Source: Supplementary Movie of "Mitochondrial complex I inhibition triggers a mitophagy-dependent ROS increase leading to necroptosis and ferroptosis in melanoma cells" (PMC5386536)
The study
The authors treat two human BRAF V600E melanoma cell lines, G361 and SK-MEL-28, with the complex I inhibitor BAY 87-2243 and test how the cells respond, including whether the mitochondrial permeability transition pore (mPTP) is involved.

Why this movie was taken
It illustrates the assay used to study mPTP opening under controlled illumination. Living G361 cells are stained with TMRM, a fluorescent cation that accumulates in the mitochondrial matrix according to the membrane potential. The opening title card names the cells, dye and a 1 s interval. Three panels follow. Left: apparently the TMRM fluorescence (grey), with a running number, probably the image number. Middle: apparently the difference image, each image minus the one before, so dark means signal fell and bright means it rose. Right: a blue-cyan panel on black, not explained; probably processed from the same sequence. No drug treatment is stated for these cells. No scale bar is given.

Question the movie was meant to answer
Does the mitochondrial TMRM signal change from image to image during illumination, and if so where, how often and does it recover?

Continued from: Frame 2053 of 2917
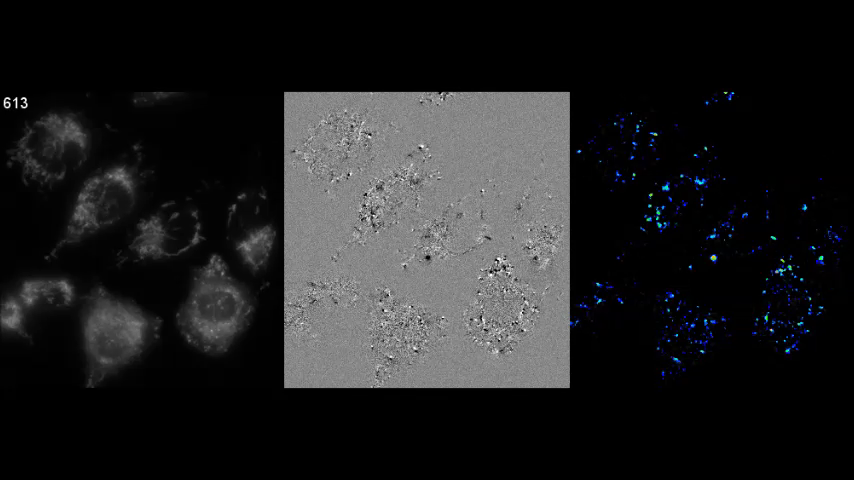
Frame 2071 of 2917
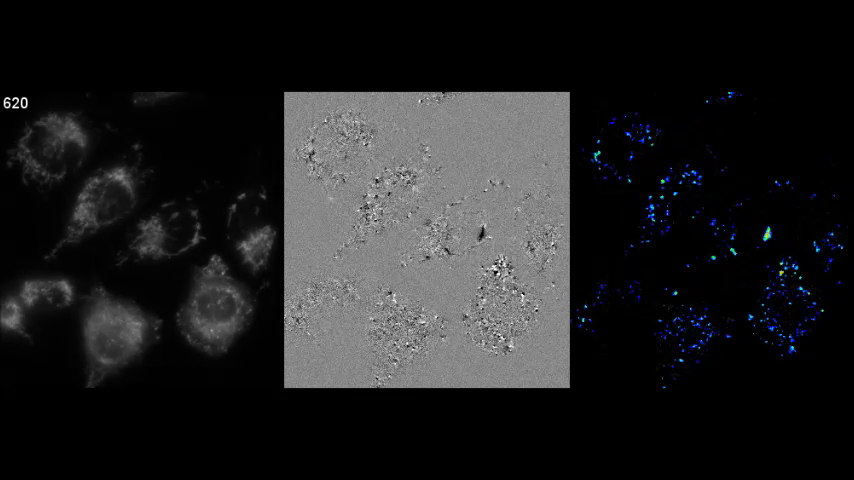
Part of the thread-rich G361 cell's isolated curved strand probably discharges at image 620. The loss is compact, elongated and largely unpaired, while neighbouring cells show only fine differences, so dye release within about 1 s fits better than residual focus drift. This strand also lost signal at 540 and had regained nearly all of it within about a minute, so the second fall looks like another round of the same cycle, as repeated brief openings of the mPTP or another leak would allow. The rest of the cell's network stays charged, so the failure remains local. Whether the segment recharges cannot be seen yet.

Just before this, mitochondria in every cell darken at 615, brighten at 617 and darken again at 618, which fits focus shifting rather than synchronised pore opening. Coming about 115 images after the shift near 500, it strengthens the case for periodic refocusing. The two failed cells are still hazy afterwards, with no sign of regained dye in their mitochondria.

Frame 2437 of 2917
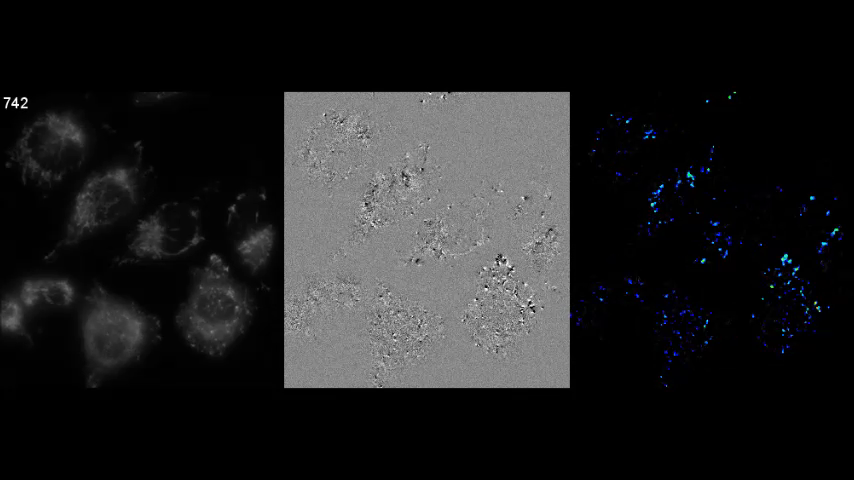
The thread-rich G361 cell now shows a full cycle of discharge and recharge. At image 681–682 mitochondria at the upper edge of its perinuclear cluster, the site that discharged at 68, lose about a third of their TMRM within about 2 s and regain most of it within 10 s, while neighbouring mitochondria hold their dye. A brief inner-membrane opening, followed by renewed proton pumping and dye uptake, fits. Reversible mPTP opening behaves this way in illuminated, TMRM-stained myotubes, where cyclosporin A largely suppressed it [PMC4244163]; the same cause here is likely but untested.

The cell's curved strand behaves differently along its length. Its lower stretch darkens at 621, just after the upper one, and brightens again by about 626. Between about 725 and 742 the upper stretch fades almost to background, through lasting depolarisation or movement. A site on the rightmost cell's strand discharges at 628 and 703.

The two failed cells regain no network. Their haze fades, but every cell dims over this time, by about 15% in survivors and 20% in failed cells, so bleaching explains much of it. The right-hand one still has coarse paired spots, probably surviving mitochondria moving.

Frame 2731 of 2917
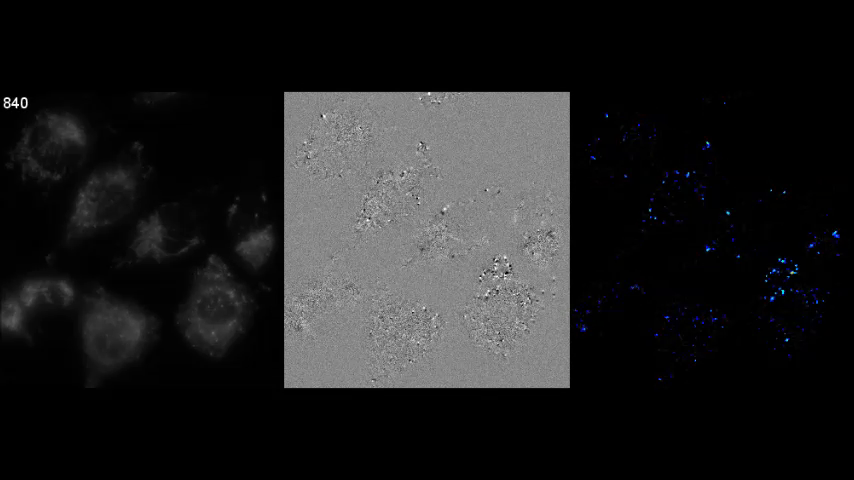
The central tapered G361 cell, one of the dimmer survivors, is now failing gradually. Its nuclear region brightens relative to its mitochondria, from about 0.17 of their signal near image 480 to a quarter by 742 and a third by 838, while the same ratio in the thread-rich cell stays below about 0.15. Its tapered end loses signal faster than the upper-left cell does. By 840 haze and spots replace many of its threads. This slow spread of TMRM into the cytosol, similar to the two bright cells minutes earlier, fits leak through the mPTP or another route, so dimmer cells may be delayed rather than protected. Weak, diffuse losses beside its nucleus at 759 and at nearly the same place at 824 may contribute; the second shows no clear return by 840.

Thread contrast falls in every cell from about 700 to 840, by a fifth or more, so focus drift accounts for part of the change; the redistribution of dye is the better evidence.

An isolated loss at 759 near the rightmost cell's strand looks like a single event. The thread-rich cell keeps its main cluster, but the thin strand around its nucleus becomes incomplete. Neither failed cell regains its network; the right-hand one still shows coarse paired spots.

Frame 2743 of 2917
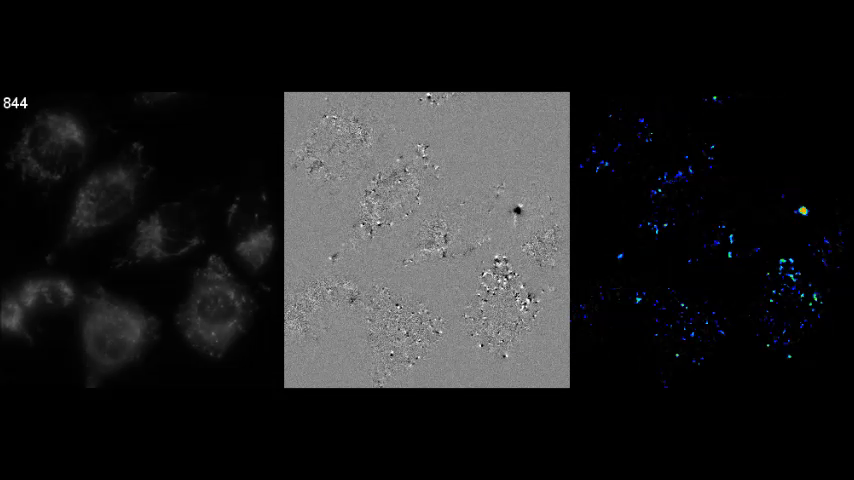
A mitochondrion, or a tight cluster, on the rightmost G361 cell's thin strand discharges at image 844. The loss is compact, the strongest in the field and has no comparable bright partner, while the same cell's main cluster shows only fine differences. Dye release within about 1 s therefore fits better than movement. Losses at or very near this place at 215, 301, 528–530, 591, 628 and 703 suggest that the membranes here stay close to threshold and repeatedly regain charge, although the same organelle cannot be traced through all of them. Opening of the mPTP is a plausible cause. The strand is still visible in TMRM, and neither the depth of the loss nor its recovery can be judged yet.

Two images earlier, at 842, mitochondria darken in every cell together, failed ones included. That is most likely the periodic refocusing, and residual drift may have exaggerated the 844 loss but would hardly single out one spot. The central tapered cell remains hazy and spotted afterwards, supporting its decline, and the right-hand failed cell still shows coarse paired spots without regaining its network.

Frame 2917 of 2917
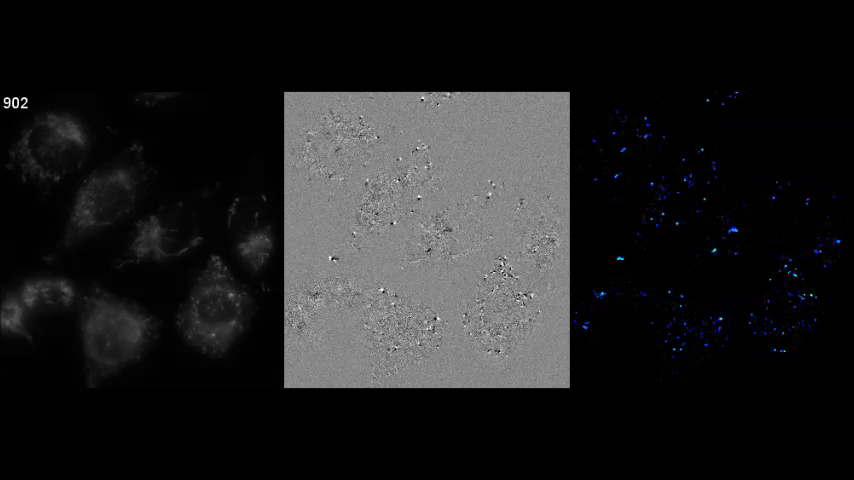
The surviving G361 cells still charge their mitochondria after about 15 minutes of light, and they lose potential only at scattered sites, mostly reversibly. The spot on the rightmost cell's strand that discharged at 844 lost about a third of its local TMRM, brightens in the same place at 846–847 and has regained most of the loss within about 10 s. At 884 the thread-rich cell loses about a fifth at the edge of its perinuclear cluster and regains most of that by about 20 s. The lower-left cell has a fainter loss at the end of its arc at 874. TMRM still marks these structures at 902, although the upper part of the thread-rich cell's strand has not returned.

Between 842 and 850 thread contrast rises in every cell as focus is corrected. The upper-left and thread-rich cells sharpen, but the central tapered cell stays hazy and spotted, so its decline is real. The two failed cells regain no network either. Light stress therefore probably produces repeated local depolarisations that reseal within tens of seconds and, in some cells, lasting failure. The mPTP is a plausible cause, but TMRM alone cannot identify it.

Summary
G361 mitochondria use respiratory proton pumping to keep the matrix negative, and TMRM follows that voltage. At image 0 every cell holds charged, threadlike networks. From about images 50–68 (roughly 1 min), groups of mitochondria depolarise within 1–3 s while neighbours stay charged; the first large one is a curved stretch in the right-hand bright cell at 60–61. Many events reverse: signal returns over about 10–60 s, and some sites discharge repeatedly. At 306–308 (5 min) a long stretch visibly releases dye into the cytosol. In the two brightest cells nuclear-region TMRM doubles while every cell bleaches; the right-hand cell turns hazy by 442 and its neighbour by about 480–500, and neither regains its network. The central tapered cell declines more slowly by 840 (14 min). At 902, other cells still charge mitochondria. Probably, light-excited TMRM generates oxidants that open the mPTP or another leak, first reversibly, then lastingly in some cells. Focus changes (71–73, 186–188, 303–310, 353–355, 380–382, 500–505, 615–618, 842–850) mimicked synchronised events.

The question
Yes: TMRM changes from image to image, in small mitochondrial groups and connected stretches, in every cell. Across about 520 sampled images free of large focus shifts, strong unpaired losses outnumber unpaired gains by about eight to one (588 to 70), roughly one per image over the whole field; the number depends on the threshold. Movement would give equal numbers, so most losses are probably abrupt depolarisations followed by slower refilling. Recovery was followed directly at several sites: 126 in the central tapered cell (30% loss, two thirds regained in about 20 s), 335 (most regained in 20 s), 540 (nearly all in a minute), 681–682 (most in 10 s) and 844 (most in 10 s). On average the local deficit roughly halves in 20 s. The failed cells do not recover by 902. TMRM alone cannot identify the mPTP, although similar photo-induced flickering in TMRM-stained myotubes was largely suppressed by cyclosporin A [PMC4244163].

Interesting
1. The two brightest cells fail first, and their dye leaks into the cytosol for minutes before threads vanish. More dye could mean more phototoxic oxidant, or these cells could be intrinsically sensitive (moderate confidence in the order, low in the cause; few cells). Relate initial TMRM to failure time across many cells while varying dye and light, with an antioxidant.

2. Connected stretches discharge together and some sites repeat: beside the right-hand cell's nucleus (126, 225, 268, 311, 335, 361), at the edge of the thread-rich cell's cluster (68, 681) and on the rightmost cell's strand (215, 301, 528, 591, 628, 703, 844). This could reflect a shared matrix or locally damaged membrane (moderate to high for repetition, moderate for the cause). Photoactivate matrix GFP to map continuity, image faster in a smaller field, and compare cyclosporin A.

3. The failed cells keep a TMRM haze to the end, their nuclear signal steady at nearly 0.6 of the mitochondrial signal, and the right-hand one keeps moving spots. Retained cytosolic dye suggests that the plasma membrane still holds some potential, and the spots may be charged fragments (moderate to low; bound dye is an alternative). Add FCCP at the end, with a voltage-independent matrix marker, a plasma membrane potential dye and a viability dye.

